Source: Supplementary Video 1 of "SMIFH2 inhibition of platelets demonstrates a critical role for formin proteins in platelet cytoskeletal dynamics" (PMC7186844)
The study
The authors treat human and mouse platelets with SMIFH2, a small-molecule inhibitor of the FH2 domain shared by formins (proteins that assemble linear actin filaments), and examine platelet shape, actin and microtubules at rest and on adhesive surfaces.

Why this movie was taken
It is one of two control examples for comparison with SMIFH2-treated platelets. Platelets from a Lifeact-GFP mouse, control treated (no SMIFH2), are filmed live on a fibrinogen-coated coverslip. Lifeact-GFP reports F-actin; SiR-Tubulin reports microtubules; DIC shows morphology. A title card comes first, then four panels: upper left, merge (actin green, tubulin magenta, DIC grey); upper right, Lifeact-GFP; lower left, SiR-Tubulin; lower right, DIC. One focal plane is followed over time. The clock in the merge reads 17:30 at the end, probably min:sec; the frame interval is not given. The scale bar is probably 5 µm, as in the matching figure.

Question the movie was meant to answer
How do the outline, F-actin and microtubules of an untreated platelet behave over time on fibrinogen?

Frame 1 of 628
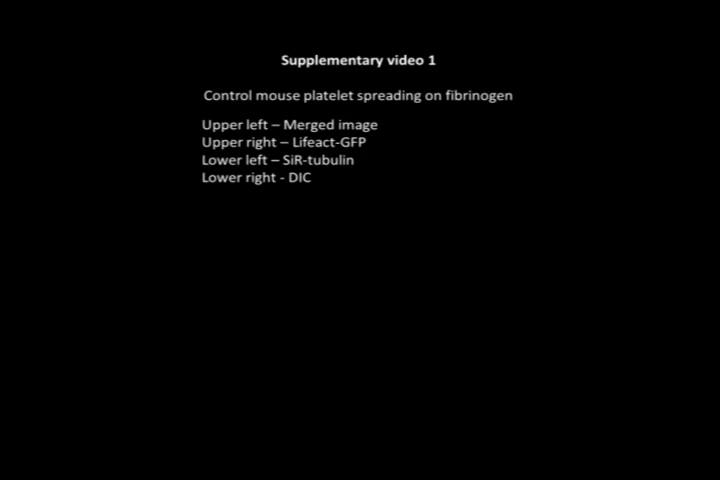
The system is a single mouse platelet, an anucleate fragment shed by a megakaryocyte, meeting immobilised fibrinogen. From other work, a resting platelet is a small disc held in shape by a marginal band, a coil of microtubules running beneath the membrane, together with a spectrin-actin cortex. Integrin αIIbβ3 binds fibrinogen and signals through Src-family kinases and Syk. Actin then polymerises: Arp2/3 builds branched networks that push out lamellipodia, while formins such as mDia1 elongate linear filaments that can supply filopodia and contractile bundles. Myosin II pulls on the actin, and the marginal band is typically reorganised as the cell flattens. Formins can also influence microtubule stability, so blocking FH2 domains could disturb both polymers.

This untreated platelet provides the baseline for that comparison. Lifeact-GFP will report where F-actin gathers, SiR-Tubulin what becomes of the microtubules, and DIC how the outline changes. SiR-Tubulin derives from a taxane and may itself stabilise microtubules somewhat, so slow coil remodelling would need cautious reading.

The platelet's state cannot yet be judged: this frame is a title card announcing a control platelet spreading on fibrinogen, with no cell in view. Whether it starts as a disc or already partly spread remains open.

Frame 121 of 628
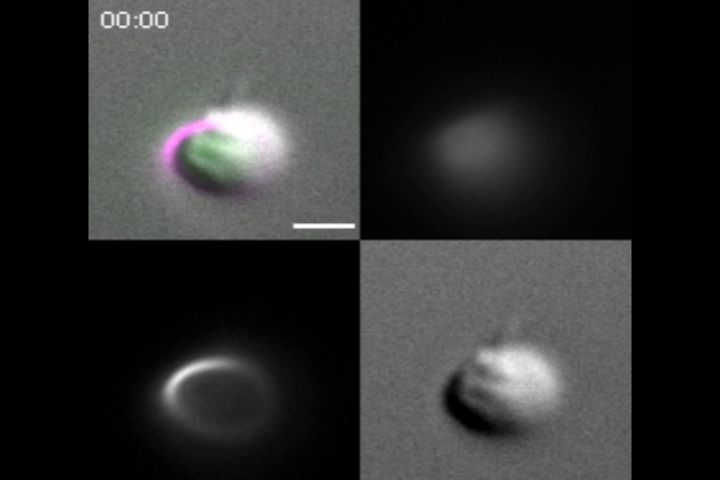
At clock zero the platelet is at or near its unspread state, which answers the question left open. SiR-Tubulin outlines an almost complete oval, so the marginal band is still a peripheral coil running close to the cell edge. One arc is much brighter. The disc is probably tilted, with that side closer to focus, though uneven microtubule bundling could contribute.

Lifeact-GFP is dim and diffuse through the cell body, with no bright rim, discrete foci or cables. Adhesion has therefore not yet produced a resolvable lamellipodium or contractile bundles, although blur could hide a thin cortex, and unbound Lifeact adds haze. The steep DIC relief fits a thick body with little flattening. A faint, thin projection from one side may be an early filopodium, but it carries no clear actin signal.

Against a 5 µm bar the coil would be about 9 µm long, too large for a typical unspread mouse platelet, so the assumed scale is doubtful.

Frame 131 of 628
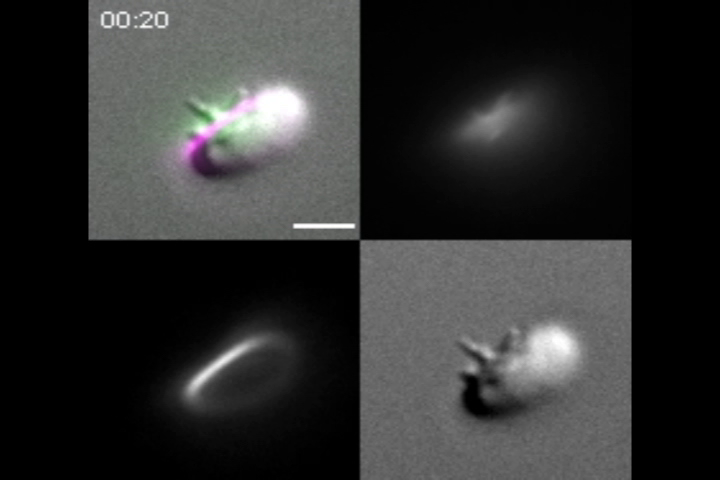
The platelet has begun its actin-driven shape change, putting out filopodia while the body is still unspread. By 20 s, several short, finger-like protrusions project from one flank beyond the marginal band. Lifeact-GFP, diffuse at first, develops a small point on this flank within 5 s and then gathers into a brighter streak with short spurs, so F-actin is probably polymerising there, in bundles that formins or other elongation factors could extend. The protrusions become sharp only in the last 5 s, as the body swings, so some may have formed earlier and rotated into focus.

The microtubule coil remains a closed loop, but it narrows and its brighter arc straightens. Because the whole body reorients with it, the disc is probably tipping toward edge-on, perhaps pivoting on a filopodial tether, though some coil bending cannot be excluded. No lamellipodium is visible. Lifeact signal near the original faint projection strengthens its reading as an early filopodium.

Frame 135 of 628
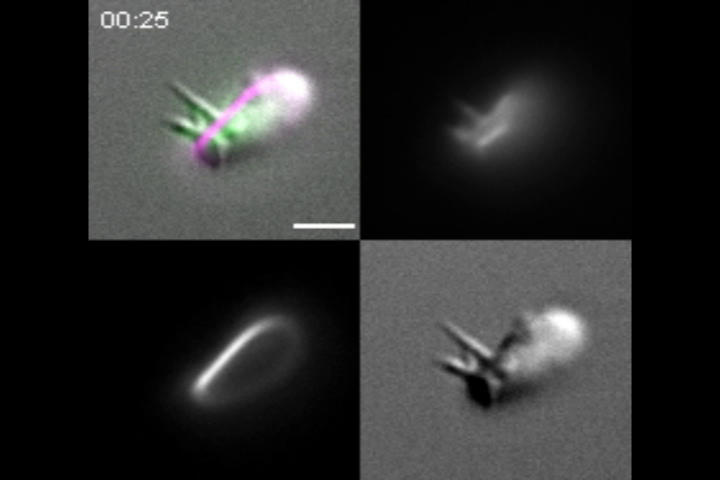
The platelet is now elongating its filopodia quickly, and they are F-actin structures that exclude the microtubule coil. Over 5 s the longest tip advances well beyond its former position and neighbouring protrusions sharpen. Lifeact-GFP runs out along at least two of them, consistent with bundled actin polymerising at the tips. Some apparent lengthening may still come from rotation into focus, so this interval gives no clean growth rate. SiR-Tubulin stays out of the protrusions.

At their base, the diffuse Lifeact signal resolves into two short streaks flanking the bright coil arc, the sharper one on the body side. If the disc is touching down on its edge, these could mark actin assembling along both sides of a narrow contact zone, though cortex seen side-on is an alternative.

The marginal band remains a continuous loop, with one arc straight and bright and the far side faint, while the thick body stays out of focus. That supports tipping rather than coil disassembly. Neither flattening nor a lamellipodium is visible yet.

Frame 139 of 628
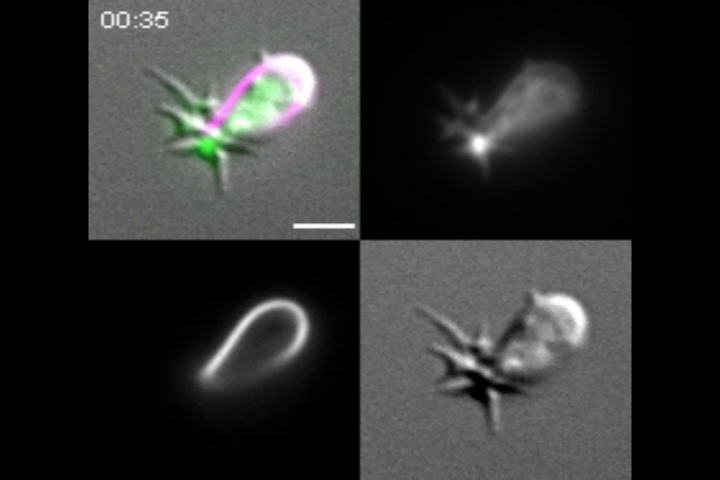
The platelet is concentrating F-actin assembly at one pole, where filopodia now radiate in several directions. A new protrusion appears by 30 s on the side opposite the first cluster and is longer by 35 s, with others fanning out beside it. Lifeact-GFP condenses over the same 10 s into an intense focus at their shared base, just beyond the coil's tip. This may be converging filopodial roots or an adhesion-linked actin nodule, which in other platelet studies depends on WASp and Arp2/3; overlap in a thick region could also brighten it. The two earlier streaks have given way to this focus, weakening the idea of a long edge contact.

The body is probably settling onto the fibrinogen: its granular interior and the coil's far arc sharpen together. This corrects the earlier edge-on reading, at least for this interval. The coil nevertheless stays teardrop-shaped, so it may be genuinely bent near the actin-rich pole, although its dim arc is still out of focus. No lamellipodium is visible.

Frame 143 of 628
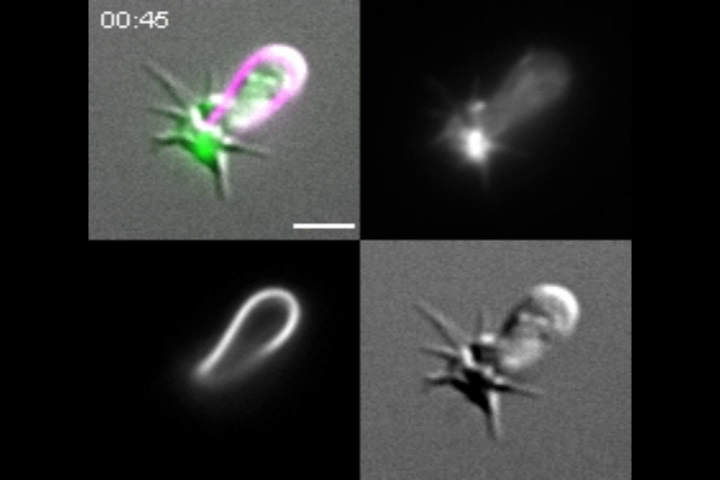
The platelet is building its actin-rich pole into a broader hub while the marginal band deforms beside it. Over 10 s the Lifeact-GFP focus enlarges and brightens, a smaller focus strengthens nearby, and signal in the body dims. F-actin is probably accumulating at this pole, though changing focus or bleaching could explain some of the dimming.

The body-side filopodium extends, while the longest one opposite keeps its tip nearly fixed as the body shifts, so it may be anchored to fibrinogen. Faint Lifeact haze and a smoother edge between neighbouring filopodial roots hint at early webbing, but not yet a clear lamellipodium.

The SiR-Tubulin loop narrows, and its straight arm gains a slight inward curve near the pole. A flat, convex ring would stay convex however it tilted, so tipping alone no longer suffices: the coil is probably bending, perhaps under actomyosin tension or cortical constraint. It remains bundled, with no sign of disassembly.

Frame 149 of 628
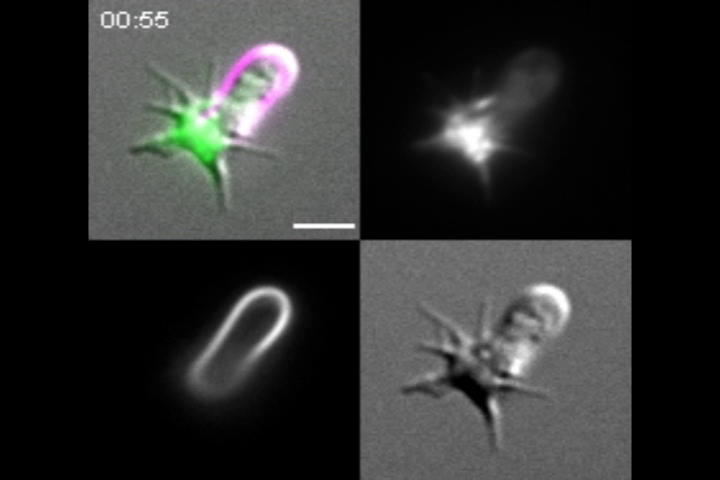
The platelet is starting to spread from its actin-rich pole, filling the gaps between filopodia while the body stays thick. Over 10 s the compact Lifeact-GFP focus becomes a broad, star-shaped patch with several bright spots, and the edge between two neighbouring filopodia becomes a smooth, concave web. This strengthens the earlier hint of webbing: probably Arp2/3-branched actin is pushing membrane out between the bundles, although membrane stretched between anchored filopodia would look similar. Three filopodia lengthen, while the long one remains nearly fixed, consistent with anchorage. Body Lifeact signal fades further, perhaps because the probe is redistributing to new F-actin, with focus or bleaching contributing.

The marginal band opens from a teardrop into a nearly parallel-sided loop with a rounded, blurred end beneath or above the actin patch. Its inward curve largely disappears, so any bending there was reversible or partly a matter of tilt. The coil remains continuous, and spreading has begun without its disassembly.

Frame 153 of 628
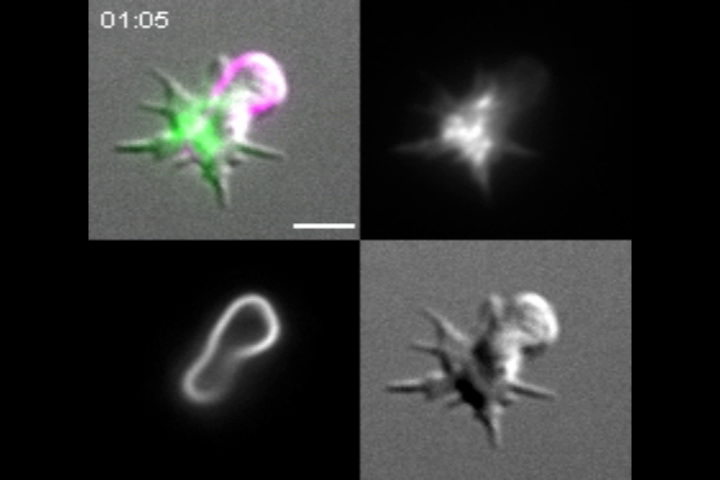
The platelet is constricting its body where the actin-rich region meets the thick, still-rounded part, and the marginal band bends with it. One arm of the SiR-Tubulin loop curves inward by 1:00 and both do by 1:05, leaving a continuous, waisted loop. Tilting a flat ring cannot create this waist, which strengthens the case for true bending. Lifeact-GFP now extends toward the body and reaches one side of the waist, while DIC shows a neck there. Actomyosin tension is a likely cause, as in other platelet studies of coil buckling, but myosin is unlabelled; cortical crowding or out-of-plane twisting could contribute.

The remaining bulb shifts toward the hub as the coil's opposite end sharpens beneath or above the actin, so the body is probably being drawn down onto the fibrinogen. The hub resolves into several Lifeact foci, possibly nodules or filopodial roots. One filopodium lengthens and short new ones appear between existing bundles, but no continuous lamellipodium has formed.

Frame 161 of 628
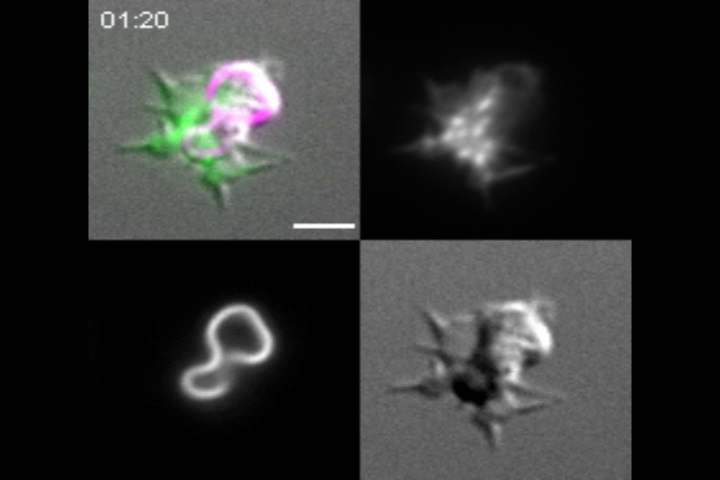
The platelet is now extending thin sheets as well as filopodia, while its marginal band folds more tightly. By 1:20 a Lifeact-faint veil bridges the gap between one filopodium and the body, with a fairly straight outer edge, which favours early lamellipodial spreading, probably Arp2/3-driven. A ruffle-like fringe and weak Lifeact arc appear at the rounded body, so actin remodelling is no longer confined to the hub. On another flank, a membrane fold at 1:10 gives way to an actin-rich streak ending near an older filopodium's tip; it could be a new filopodium or a bundled web edge.

The hub separates into discrete Lifeact foci, strengthening the nodule reading, although filopodial roots remain possible.

The microtubule coil deepens its waist into two unequal lobes, shortens end to end and becomes angular. This fits continued inward force on a still-bundled coil. One arm is blurred at the waist, so twisting into a crossed figure-of-eight cannot be excluded, but nothing indicates disassembly.

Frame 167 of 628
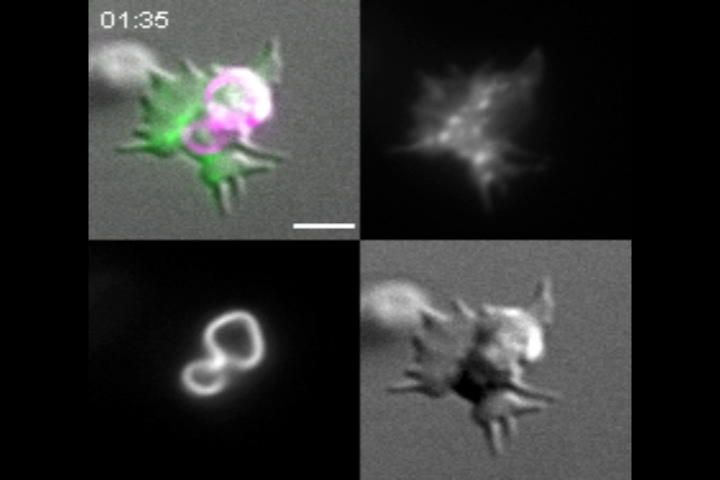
The platelet is moving from filopodial to lamellipodial spreading. The veil first seen at 1:20 widens into an almost continuous thin sheet along that flank, leaving older filopodia as short spikes on its edge. New spikes appear there by 1:25-1:30, and the one nearest the body is gone by 1:35, so some are short-lived or overtaken by the sheet. The fringe at the rounded body becomes a Lifeact-positive, spike-tipped protrusion, confirming a second actin-assembly site. Lifeact foci shrink and dim as weaker signal fills the sheet, probably through redistribution into branched networks, though bleaching may add to the loss.

The marginal band tightens into a near figure-of-eight: its blurred arm sharpens and the lobes meet at a bright junction. Pinching and crossing remain indistinguishable. Actomyosin could drive this, but in other platelet studies motor-driven microtubule sliding lengthens and buckles the coil. The coil stays bundled.

A second platelet, still out of focus, drifts alongside; contact is unproven.

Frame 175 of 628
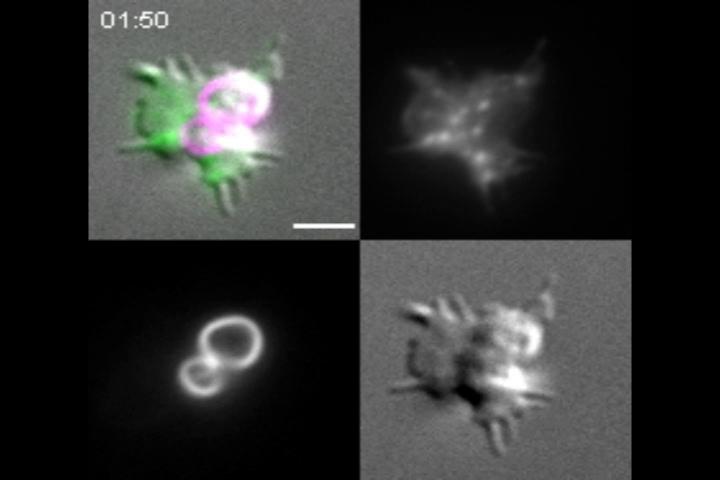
The platelet keeps broadening its lamellipodial flank while its marginal band relaxes into two rounded loops. By 1:50 part of the flank that was ragged with spikes has a smooth, convex margin outlined by weak Lifeact signal, as expected if branched actin advances the membrane between filopodia. A thick, actin-positive ridge stands at that flank's corner from 1:45, perhaps a ruffle or folded sheet. Across the cell, the filopodium beyond the rounded body extends a thin tip. The Lifeact foci persist, so they outlast some of the spikes and may be nodules.

The larger microtubule lobe loses its angles and the smaller becomes nearly circular. A ring with excess curvature adopts a twisted, out-of-plane shape like this (PMC5860797), so twisting now seems likelier than pinching, though one focal plane cannot prove it. The coil's projected contour is about as long as when it was a single loop, so it has bent without evident lengthening or loss.

The second platelet turns edge-on over the flank at 1:40, then drifts across the cell out of focus: its coil is a diffuse streak at 1:45, and it probably causes the bright relief beside the body at 1:50. It has not visibly anchored; whether it touched and provoked the ridge is unknown.

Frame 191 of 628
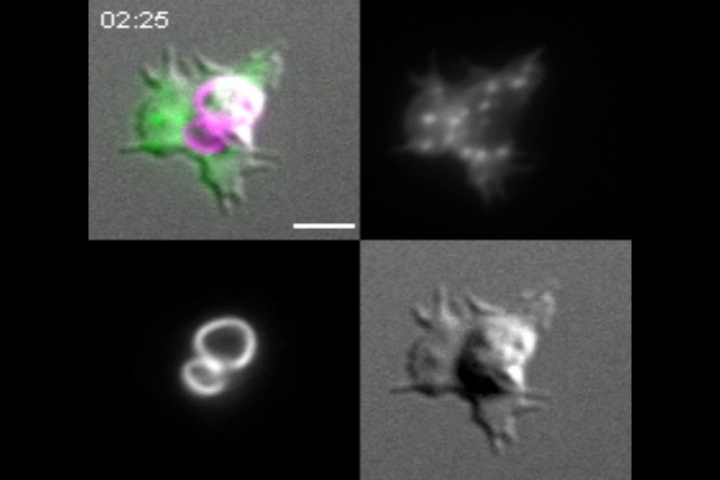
The platelet is now filling in the gaps between filopodia on several sides, while its thick body stays rounded around the folded coil. Two parallel filopodia at the original pole are joined by a thin web, and a Lifeact-positive sheet broadens at the opposite second assembly site. Branched actin probably drives both, though membrane stretched between anchored filopodia could contribute to the first. The thick ridge on the flank is gone by 2:00, leaving spikes, which favours a transient ruffle.

Lifeact signal sharpens into separate foci, several lined up around the body and into the second site. Foci along the body edge and away from filopodial roots fit adhesion-linked nodules better than bundle ends, but no nodule protein is labelled.

The marginal band keeps its two loops, which draw slightly closer together without clear breaks, so the fold is stable over this interval.

The passing platelet completes its crossing: its coil is a short rod just beyond the body at 1:55 and farther off at 2:05, and it has left by 2:15 without attaching. The bright DIC relief at 1:50 therefore belongs mostly to it and should not be read as body thickness.

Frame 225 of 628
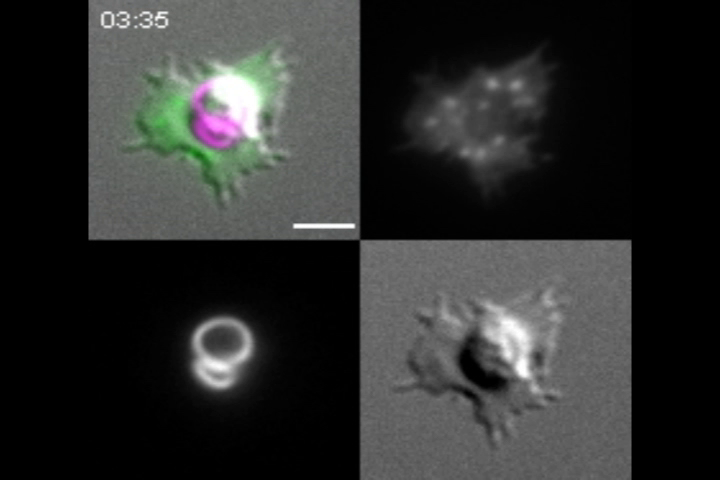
The platelet is closing its sheet around the body while its marginal band folds into a more compact coil. From 2:35 the second assembly site sends a Lifeact-positive sheet along the previously bare side of the body, leaving a notch beside the neighbouring filopodia. By 3:35 the notch is narrower, and those filopodia, prominent at 3:10-3:20, survive as short spikes on a web joined to the original pole. The sheet probably overtook them, although partial retraction is possible.

Lifeact foci now lie roughly around the body, while weaker signal spreads more evenly through the sheets. Some foci fade, but several sites have stayed occupied for about two minutes. That is long for nodules, whose median lifetime in mouse platelets on fibrinogen is 22 s by TIRF (PMC4458878), so these foci are either unusually stable or repeatedly rebuilt in place.

The smaller microtubule lobe slides beneath or above the larger one and flattens to a nested crescent as the larger rounds up. This overlap favours a twisted ring folding over itself, though tilt of the small lobe may exaggerate it. The coil is therefore not stably folded, as I suggested earlier, but it remains bundled. The central body is still thick.

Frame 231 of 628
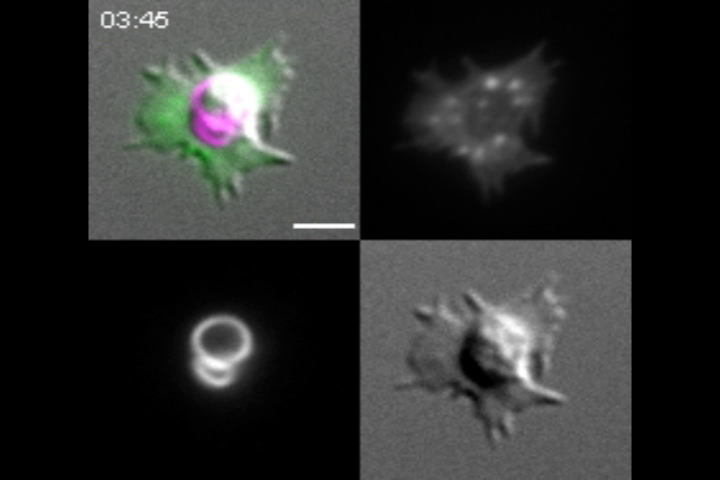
The platelet is consolidating part of its ragged edge into a tapered, actin-containing point while small protrusions keep growing elsewhere. On one flank, short spikes at 3:35 give way within 10 s to a smooth ridge running from the thick body to a sharp tip. An isolated Lifeact spot near that tip becomes continuous with the sheet. Neighbouring filopodia may have merged or been bridged by membrane, perhaps under tension between the body and an anchored tip. A folded ruffle is also possible, because DIC relief is strong there without a matching bright actin cable.

Across the body, a short filopodium lengthens from a previously ragged margin, so protrusion continues as sheets fill in.

The Lifeact foci keep their positions. Their brightening at 3:40 reverses across the whole cell, so it probably reflects illumination or focus rather than actin assembly. The nested microtubule loops barely change, so local edge remodelling can proceed without further visible coil folding.

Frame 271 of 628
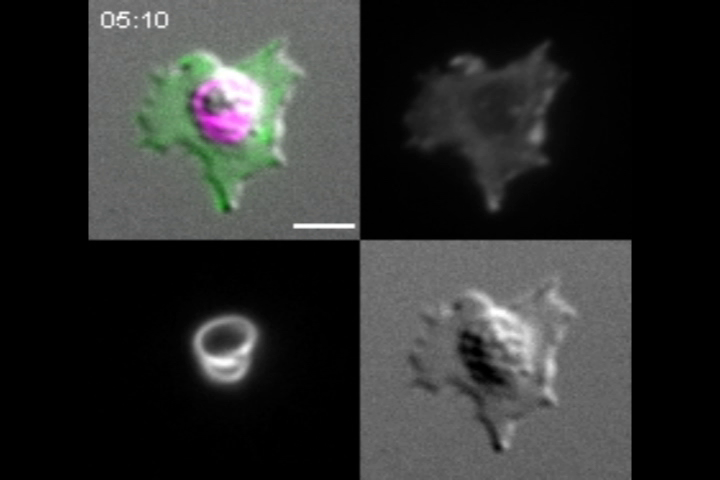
The platelet is shifting its F-actin from compact foci to its spreading edge while its body begins to flatten. The Lifeact foci dim from about 4:30 and are nearly gone by 5:10, yet patches and arcs at the margin brighten, so bleaching alone cannot explain the loss. Nodule disassembly is likely, as in other spreading platelets, though a focus shift could contribute; no stress fibres have replaced them.

Short-lived marginal arcs appear at different places, and by 5:10 a curled, Lifeact-positive fold rises beside the body, probably a ruffle. Between 4:40 and 5:00 the sheet fills the remaining gap beside the body. The tapered ridge I called consolidated broadens and largely subsides, so it was transient; on a nearby flank, neighbouring spikes become one actin-tipped point.

The body's steep DIC relief softens and granular texture emerges, consistent with flattening. The nested microtubule loops become more oval and overlap slightly more, but stay bundled, so the sheet advances without the coil expanding with it.

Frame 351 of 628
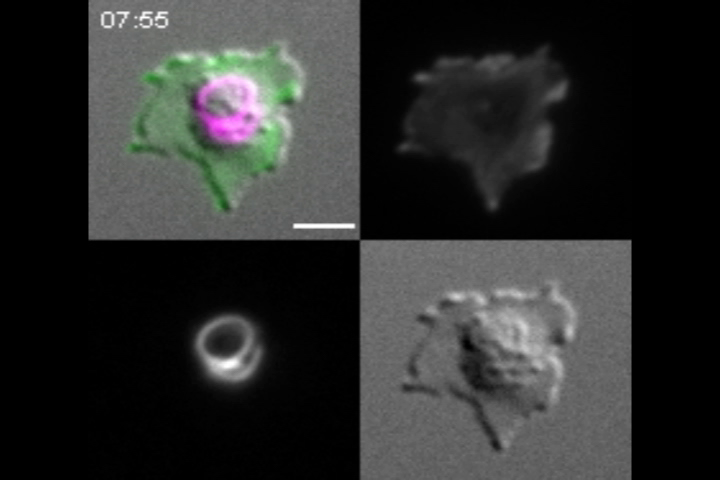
The platelet is rounding out its sheet by local bursts of marginal actin assembly while the folded microtubule coil compacts at its centre. Until about 7:00 the outline changes slowly; then by 7:30 the deep notch beside the body fills, leaving a nearly straight, Lifeact-rich margin. Advance behind an actin-rich edge favours branched-network protrusion over passive membrane stretching. By 7:55 the opposite flank carries convex, Lifeact-positive lobes where short arcs had come and gone. Spread area has grown by about 14% since 5:10. Two pointed corners persist with a concave edge between them, probably held by adhesions. The curled fold opens into separate Lifeact-positive lumps along its margin by 5:40, supporting a transient ruffle.

Lifeact is now weak in the interior, without stress fibres or the earlier ring of foci, and the body's softer DIC relief suggests further flattening.

The smaller microtubule lobe shifts sideways until the two loops largely overlap. One of its arms stands out beside the larger loop, and by about 7:45 the end of that arm no longer visibly joins it. The arm may rise out of focus, or the bundle may have opened there. Most of the coil stays bundled and central, so the sheet spreads without an expanding microtubule frame.

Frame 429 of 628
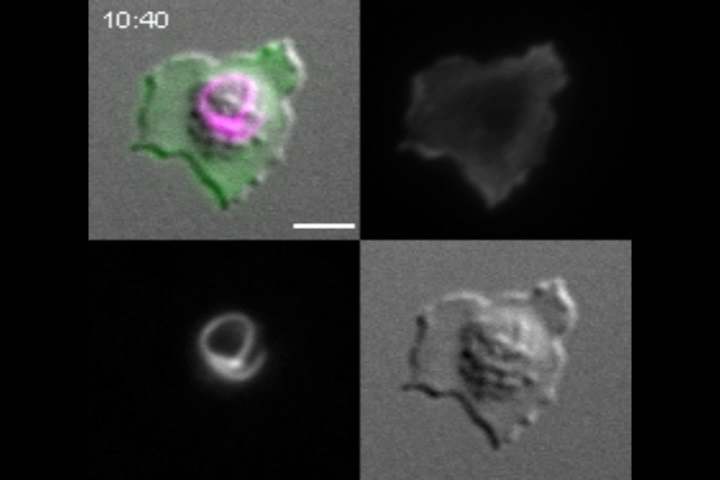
The platelet has largely stopped gaining ground and is remodelling its edge, exchanging spikes and Lifeact-rich lobes for a smoother sheet. On the body-side flank, the notch between two lobes fills by 8:25, and an actin-bright point rises there at about 8:45. Instead of dying in place, the bright patch travels along the margin, passing 9:15 partway down the flank and reaching the nearest pointed corner by about 9:55. F-actin assembly is thus probably being relayed sideways along the edge, with a sliding membrane fold as an alternative. One corner broadens into a lobe, while the two pointed corners stay fixed and the edge between them becomes a continuous concave border with thin Lifeact signal, as expected for membrane under tension between adhesions.

Lifeact becomes more even, with faint bands inside the margin that could be early actin arcs, but no stress fibres.

The overlapping coil stays compact over the granular centre. Its outer arm increasingly resembles an open hook fading at one end, so local opening is possible, though the arm may simply leave focus. Several platelets pass between about 9:25 and 10:10, one over the pointed corner, and none remains attached.

